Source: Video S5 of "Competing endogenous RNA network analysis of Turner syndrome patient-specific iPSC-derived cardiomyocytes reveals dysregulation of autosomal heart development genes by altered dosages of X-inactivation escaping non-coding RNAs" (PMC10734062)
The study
The authors make induced pluripotent stem cells (iPSCs) from blood cells of healthy women (46,XX) and of Turner syndrome patients (45,X, one X chromosome), turn them into cardiomyocytes in culture, and compare the cells' behaviour and their coding and non-coding RNAs.

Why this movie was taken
It belongs to a set of three for a knockdown experiment: wild-type cardiomyocytes with a control shRNA, wild-type cardiomyocytes with an shRNA against the X-linked non-coding RNA lnc-KDM5C-4:1, and, in this file, Turner syndrome cardiomyocytes differentiated alongside for comparison. The culture is at day 8 of a stepwise differentiation protocol. Single panel, greyscale transmitted-light view of living cells; no fluorescent marker is described. Beating was scored on clusters of cardiomyocytes. There are 71 frames; the frame interval, playback speed, magnification and scale are not given, and no clock or scale bar is visible in the frames examined.

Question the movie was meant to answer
Is there contractile movement in this culture at day 8, where in the field, and how often does it recur?

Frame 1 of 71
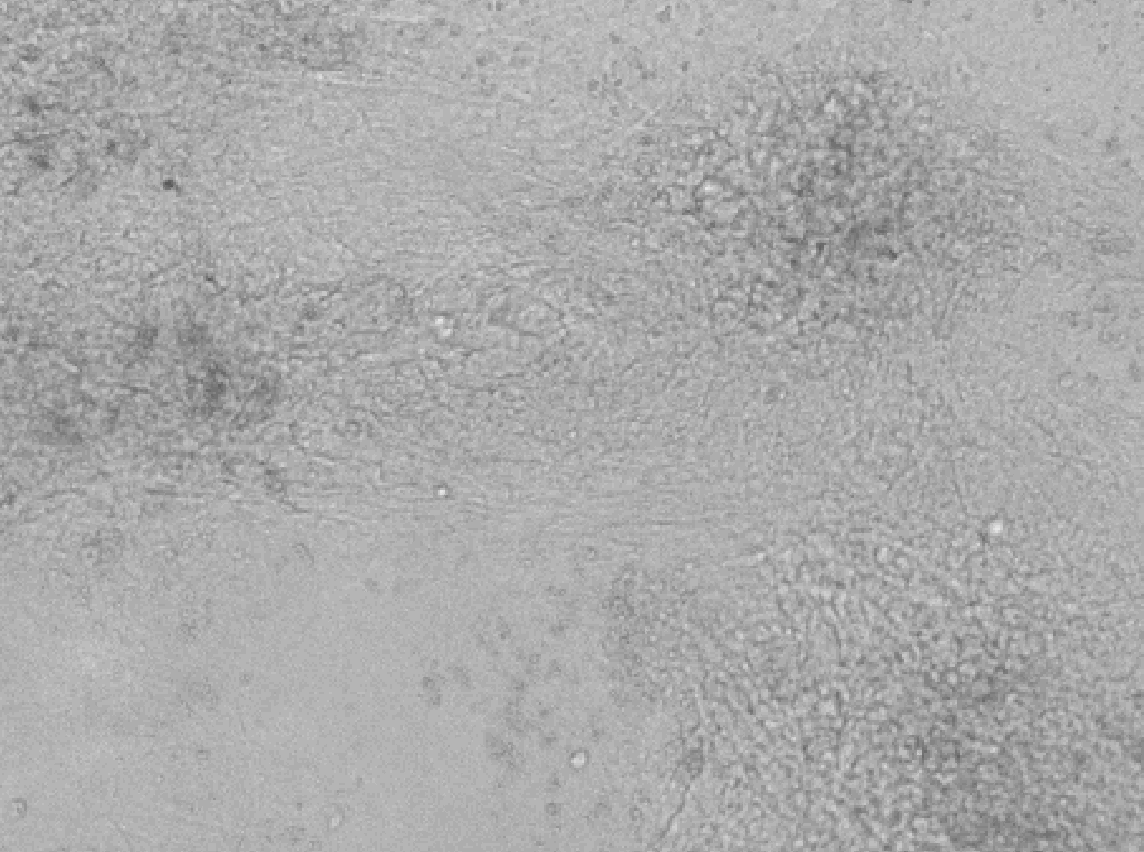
Turner syndrome (45,X) iPSCs have been driven toward heart muscle, and by day 8 they form a continuous but uneven culture. Several thick mounds of packed, small cells, dark because light crosses many layers, are linked by a thinner sheet whose fine parallel streaks suggest elongated cells or matrix pulled taut between mounds. Beside them lies a nearly smooth, thin area with scattered debris or loose cells.

In other iPSC cultures, beating typically starts around days 7 to 10, usually in such dense patches. Immature cardiomyocytes depolarise spontaneously through pacemaker currents and calcium cycling. Calcium entry and release from the sarcoplasmic reticulum let myosin pull on actin in young sarcomeres, gap junctions spread the excitation, and reuptake and extrusion of calcium allow relaxation. A beating cluster should therefore shorten together, tug its neighbours and recoil.

The movie tests whether 45,X cells have reached that stage, for comparison with 46,XX cells with or without lnc-KDM5C-4:1 knockdown. Probably, having one X lowers the dose of some X-linked transcripts that support this maturation.

One frame cannot separate rest from contraction, and without a marker the mounds are only candidate cardiomyocytes; their dense texture and the streaked sheet give the reference for detecting displacement.

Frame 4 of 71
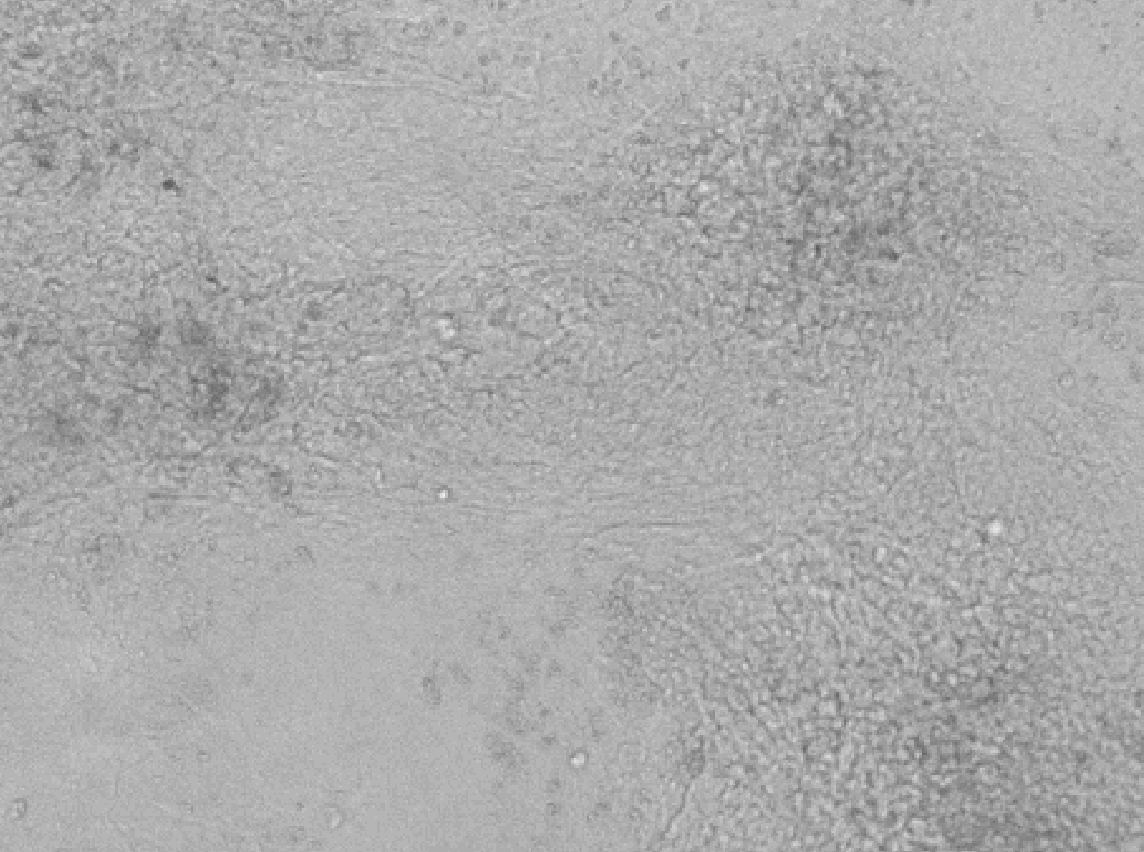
The heart-muscle tissue lets go of a contraction that was already under way when the movie opened. From frame 1 to frame 3 the mounds stay drawn in, and by frame 4 cells spread outward from the cores of the round upper mound and of the two far-side mounds at the field's edge. The upper mound's projected area grows by about 6%, the lower far-side mound's by about 5% and the upper far-side mound's by about 3%. Bodies in the bridging sheet slide back toward the thin area because the mounds no longer pull on them.

The broad lower mound, bordering the thin area, also loosens, but by only 1 to 2%, and the tissue between it and the upper mound, which had been stretched by about 3%, shortens again. Loose bodies on the thin area barely move, so the dish has not shifted. Several mounds widening at once, each about its own core, fits relaxation of contractile clusters. Probably calcium is being pumped back into the sarcoplasmic reticulum and out of the cells, so cross-bridges detach and stretched matrix recoils.

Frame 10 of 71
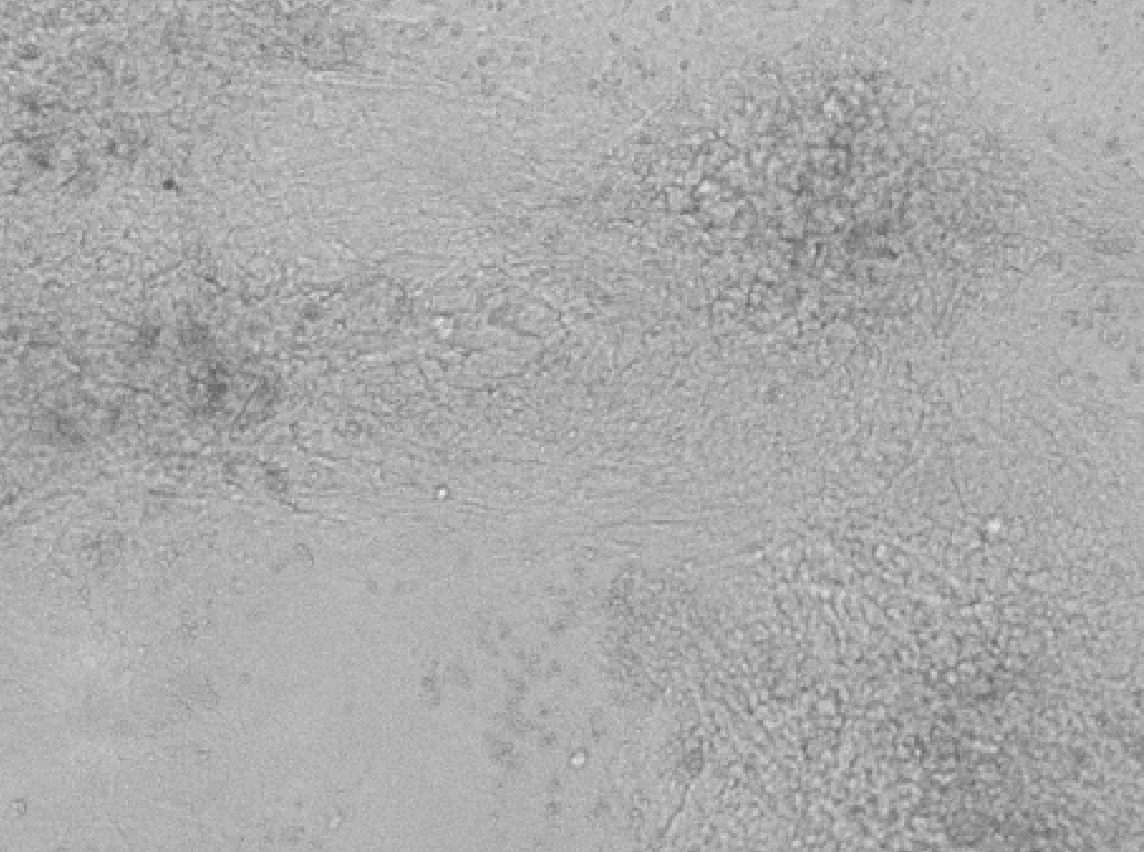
The culture rests for five frames and then beats. From frame 5 to frame 9 the mounds and sheet hold their relaxed positions. At frame 10 the upper mound and both far-side mounds shorten together, each drawing tissue in from its surroundings: the upper mound's area falls by about 4% in one step, and cells on the flanks of all three mounds travel toward their cores. The two bright bodies in the bridging sheet are pulled toward the far-side mounds and away from the thin area.

The lower mound has hardly begun to shorten. Its lip facing the upper mound is instead dragged toward the upper mound, as expected if it is still relaxed while its neighbour pulls. Convergence on several separate cores cannot come from drift or focus, and loose bodies on the thin area stay put. Probably a spontaneous depolarisation has spread through gap junctions and opened calcium channels almost simultaneously in three mounds, letting myosin pull on actin, with the lower mound excited later.

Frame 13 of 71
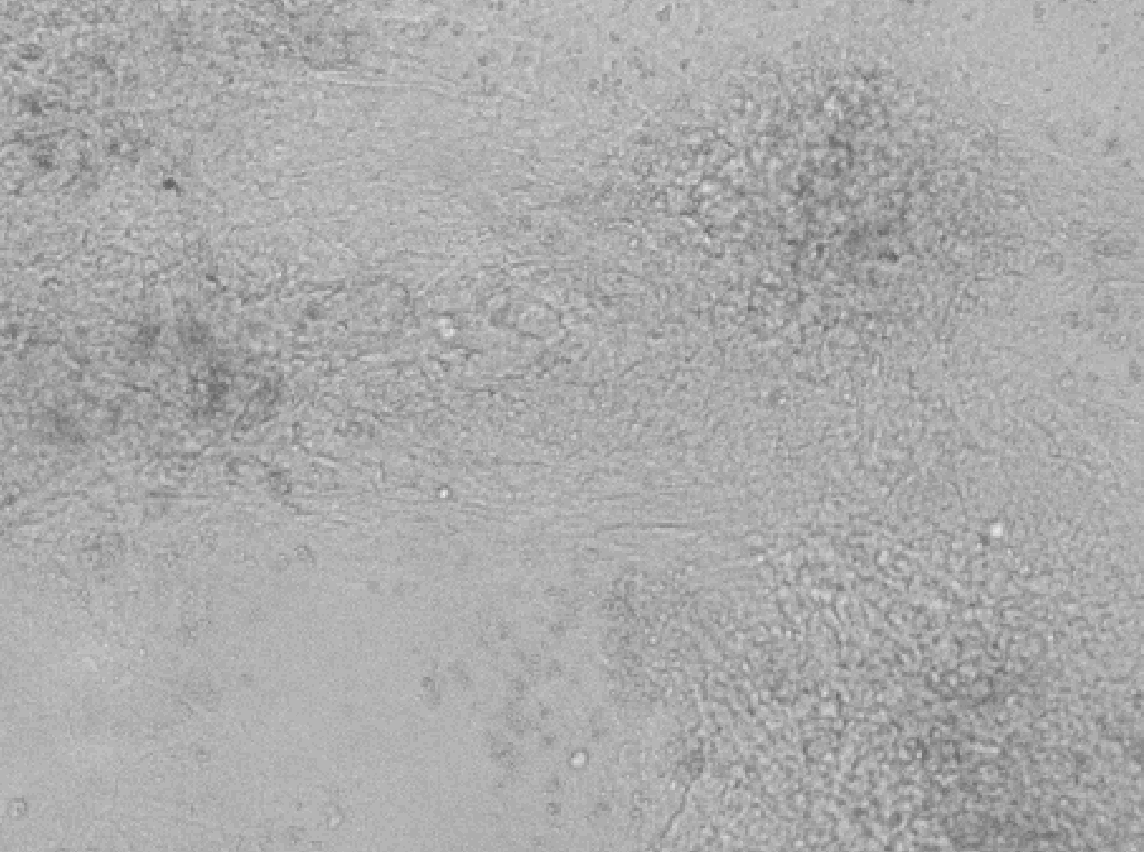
The beat reaches its peak, is held for about two frames, and then lets go unevenly. At frames 11 and 12 the upper and far-side mounds are most compact, the upper one about 6% smaller in area than at rest, and the lower mound now shortens too. The tissue between the upper and lower mounds is pulled from both ends and lengthens by about 3%.

By frame 13 the upper and far-side mounds have lost roughly two thirds or more of their shortening, while the lower mound is still at its tightest. The tissue between them therefore snaps toward the lower mound, as one end of a tug-of-war would when the other releases. This striking movement of the small body there is relaxation of the upper mound seen against a still-contracted neighbour. The lower mound thus trails by about one frame in both shortening and release, as would happen if excitation reached it later. Probably calcium is already being cleared from the earlier mounds while it is still high in the lower one.

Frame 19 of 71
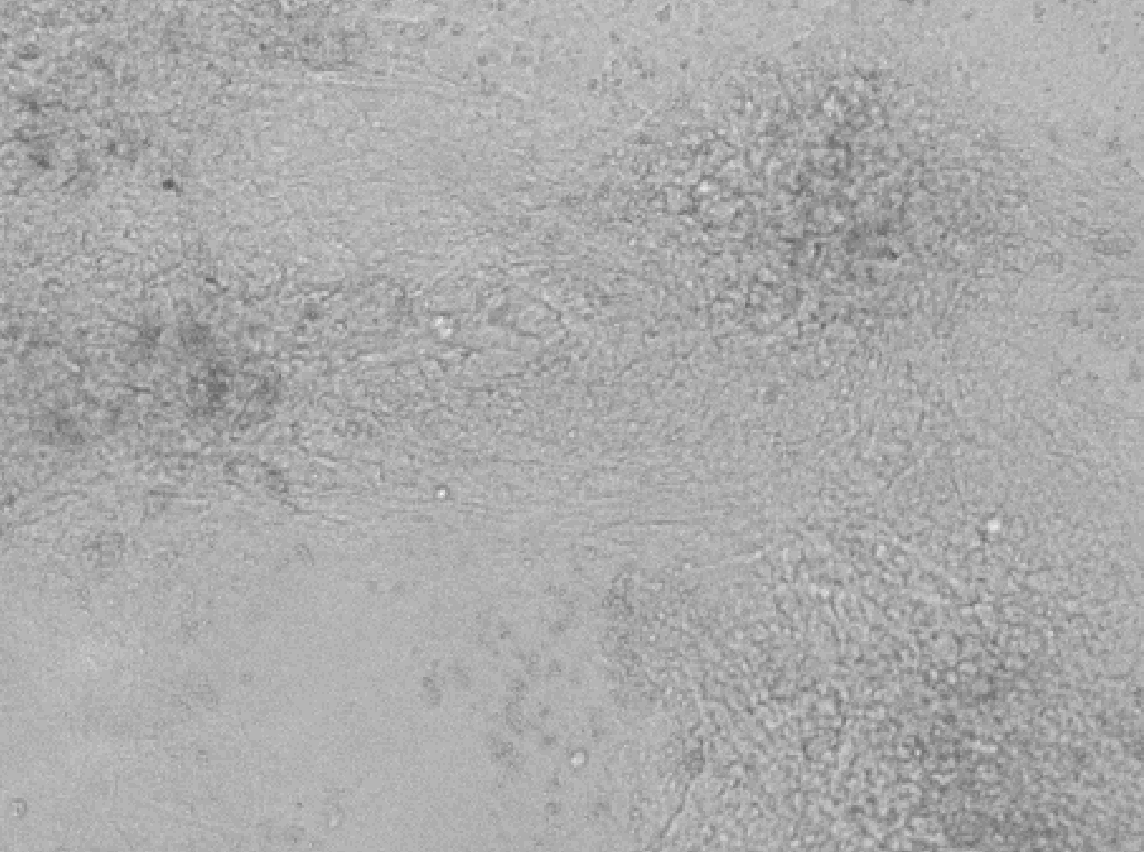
The lower mound finishes relaxing, the culture rests, and a second beat begins. At frame 14 the tissue between the upper and lower mounds is nearly back in place, trailing the upper mound by about one frame. The last few tenths of a percent of shortening fade more slowly over the next frames. In other iPSC cardiomyocyte sheets relaxation also has fast and slow phases, linked to calcium uptake and then to its extrusion by the sodium-calcium exchanger (PMC7511828).

Frames 15 to 18 are quiet. At frame 19 the far-side mounds and the upper mound draw in again, by about 2 to 3% in area, and the lip of the lower mound is once more pulled toward the upper mound before the lower mound itself shortens. Half-contraction of the upper mound falls about nine frames after the previous one. The same mounds therefore move in the same order in both beats, which fits one pacemaking rhythm spreading through connected tissue better than independent twitches. Where excitation starts cannot be told without a voltage or calcium signal.

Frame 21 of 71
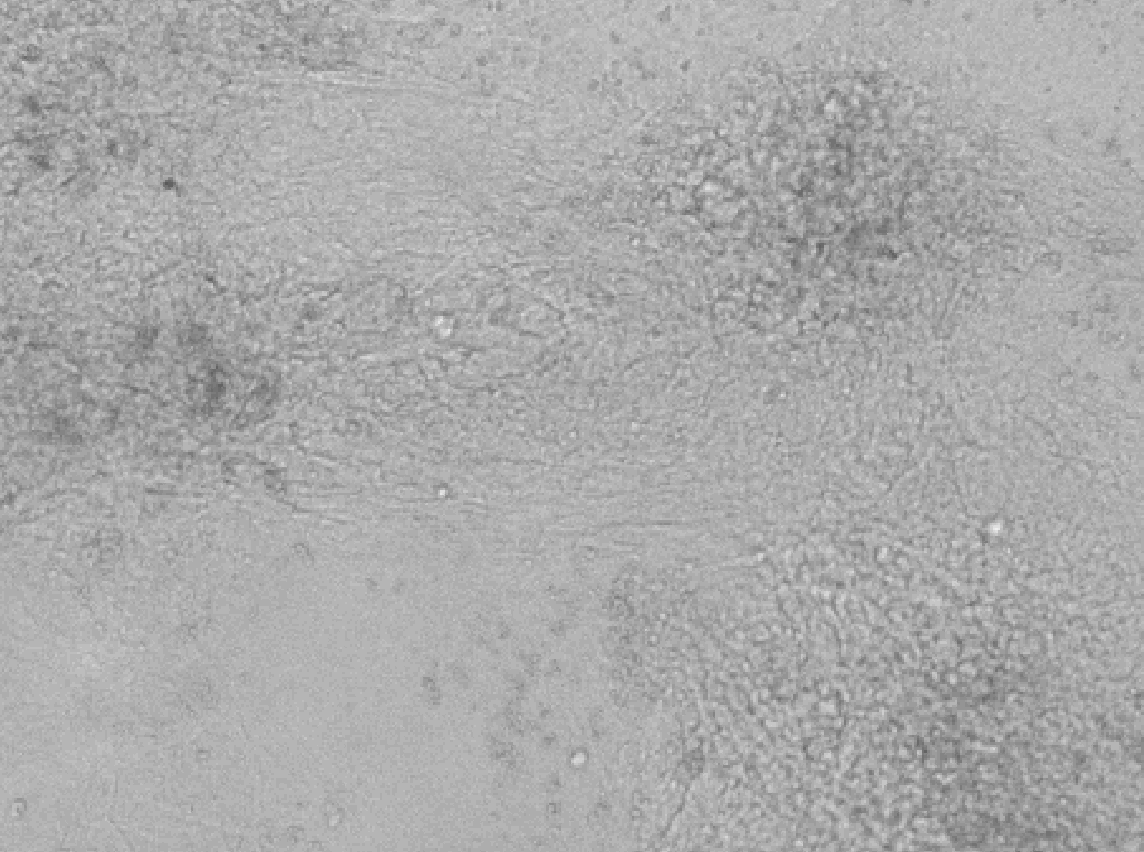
The second contraction completes and the lower mound joins in. By frame 20 the upper and far-side mounds have nearly finished shortening, and at frame 21 they are at full contraction, the upper one again about 6% smaller in area than at rest. Cells on the upper mound's flank facing the far-side mounds have moved in toward a core that hardly shifts, as expected for a mound that contracts about its own centre.

The lower mound, slack at frame 19, now shortens by a little over 1% and pulls its lip back from the upper mound, so the small body between them reverses its earlier travel. The tissue there is stretched by nearly 3% between two active ends, and it is probably softer or less contractile than the mounds. The bodies in the bridging sheet stay displaced toward the far-side mounds, which are holding their pull. Probably calcium is high in all the mounds at this moment, the lower mound having reached that state last.

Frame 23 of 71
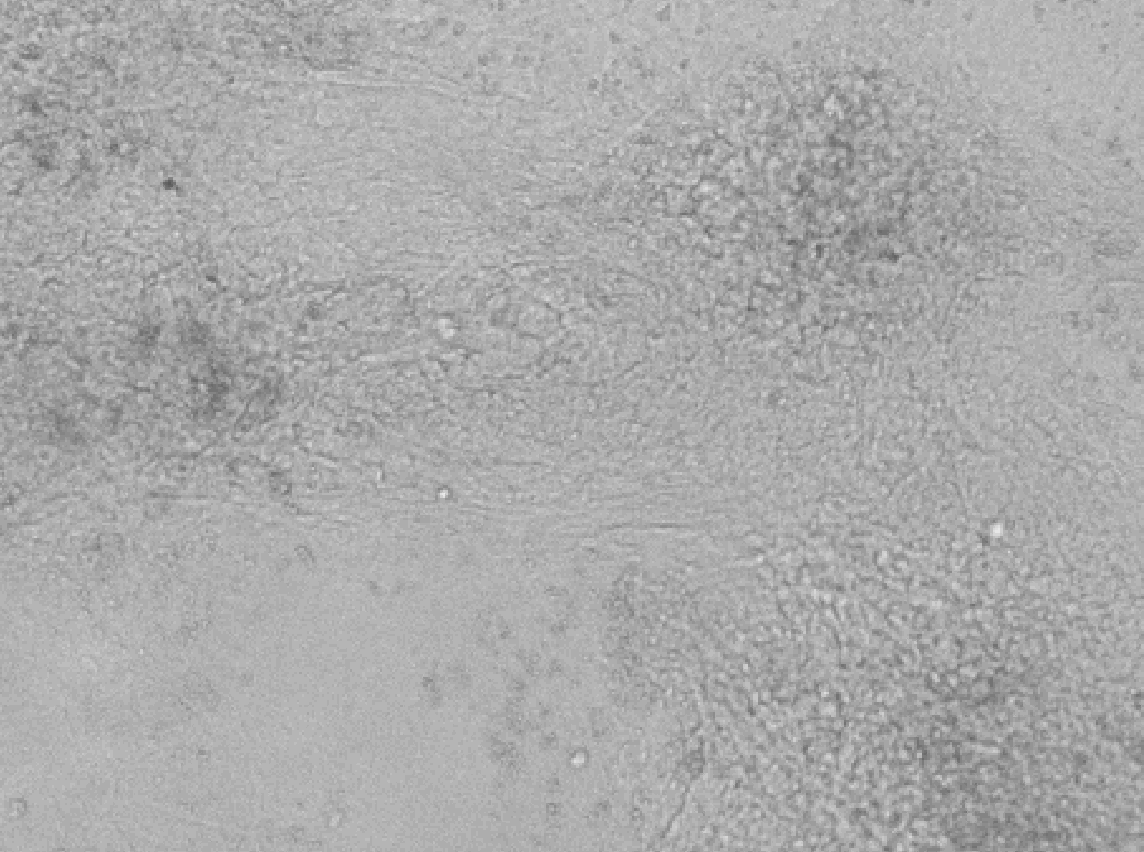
The second beat is held through frame 22 and then released at frame 23. At frame 22 the mounds are as compact as in the previous frame. One frame later the upper mound has lost more than three quarters of its shortening and the far-side mounds even more in the case of the lower one, with cells moving outward from each core and the sheet bodies sliding back.

The lower mound is still near its tightest, so the tissue between it and the upper mound is drawn strongly toward it. This repeats the sequence of the first beat: the lower mound relaxes last because it was activated last. The upper mound's near side moves toward the lower mound because its own pull has ended, so it is neither starting a contraction nor being freshly stretched. Probably calcium reuptake is under way in the early mounds, cross-bridges are letting go, and the lower mound will follow when its own calcium falls.

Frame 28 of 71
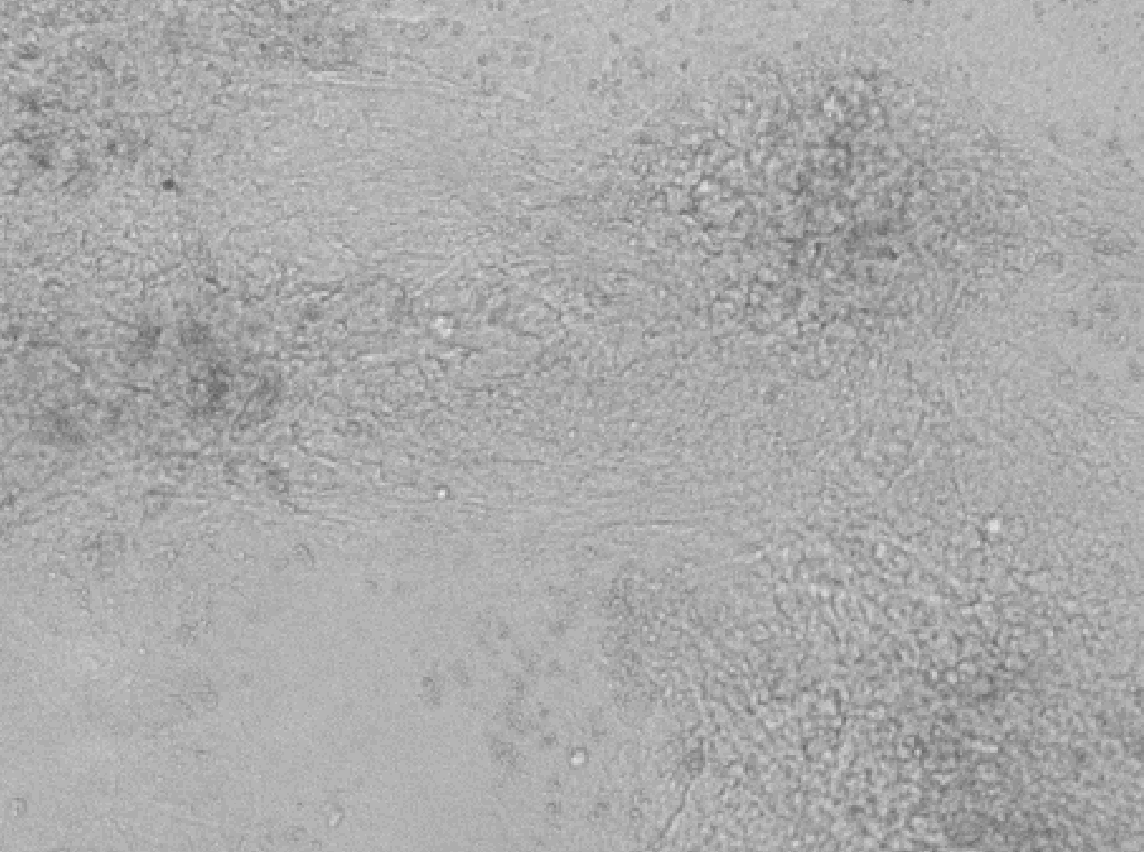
The tissue completes its relaxation, rests briefly, and starts a third beat. At frame 24 the lower mound has let go and the tissue between the mounds is almost back to its resting length. Frames 25 to 27 are mechanically still. At frame 28 the far-side mounds and the upper mound draw in together, each losing about 2 to 3% of its area in one step, while the lower mound is not yet shortening and its lip is pulled toward the upper mound.

The onset comes about nine frames after the last one, so the first three contractions recur almost evenly. Each has an abrupt start, a short hold and a release, which fits spontaneous depolarisation followed by a calcium transient in coupled, immature heart cells. The rest between beats probably covers the slow pacemaker depolarisation, which cannot be seen here. The far-side mounds are fully active contributors to the beat.

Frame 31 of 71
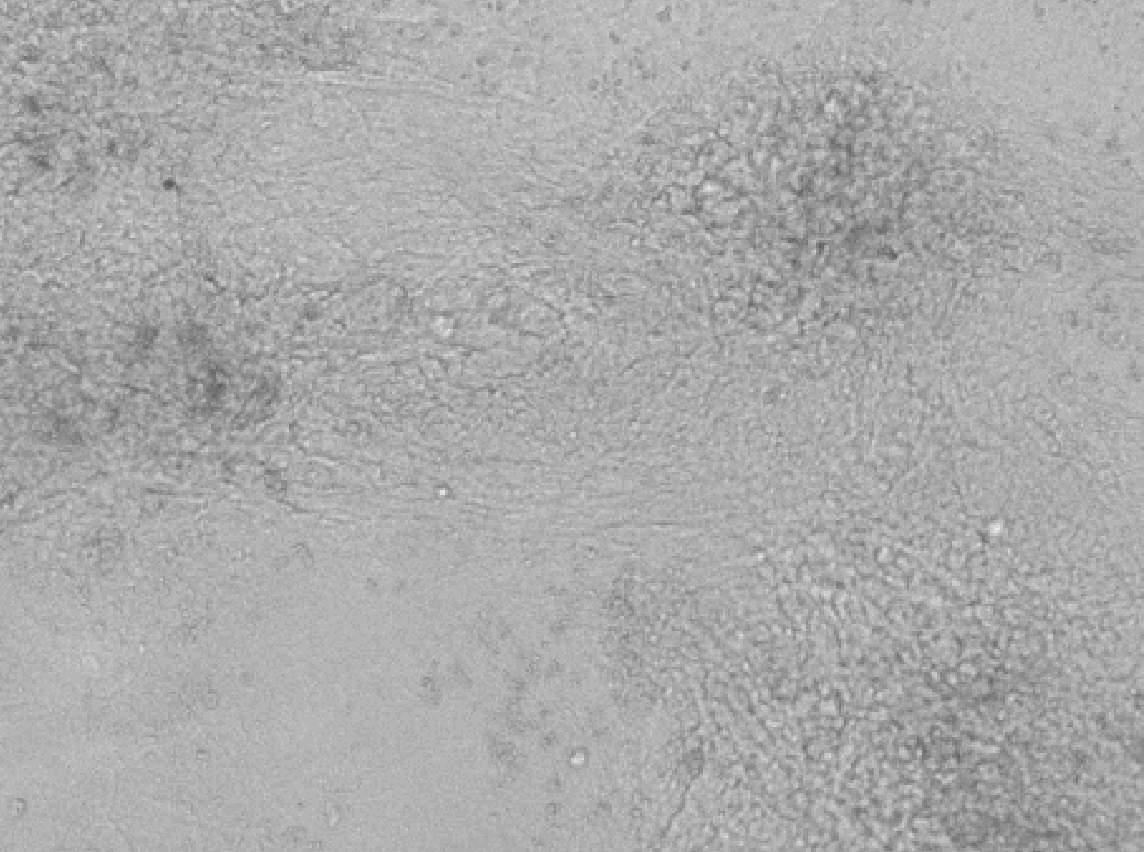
The third contraction grows to full strength over three frames. The upper mound shortens from about 3% at frame 28 to nearly 5% at frame 29 and about 6% at frames 30 and 31, with its flank facing the far-side mounds closing on a nearly fixed core. The far-side mounds shorten in parallel, and the bodies in the bridging sheet are held toward them.

The lower mound again follows: its lip is first dragged toward the upper mound and then, from frame 30, pulled back as the lower mound shortens by about 1.5%. The tissue between the two lengthens by about 3% under load from both ends. The same depth of shortening as in the earlier beats suggests that about the same number of cells is recruited each time. Probably excitation spreads through gap junctions to every mound on each beat, with a short delay to the lower one, although matrix alone carries the mechanical drag that precedes its own shortening.

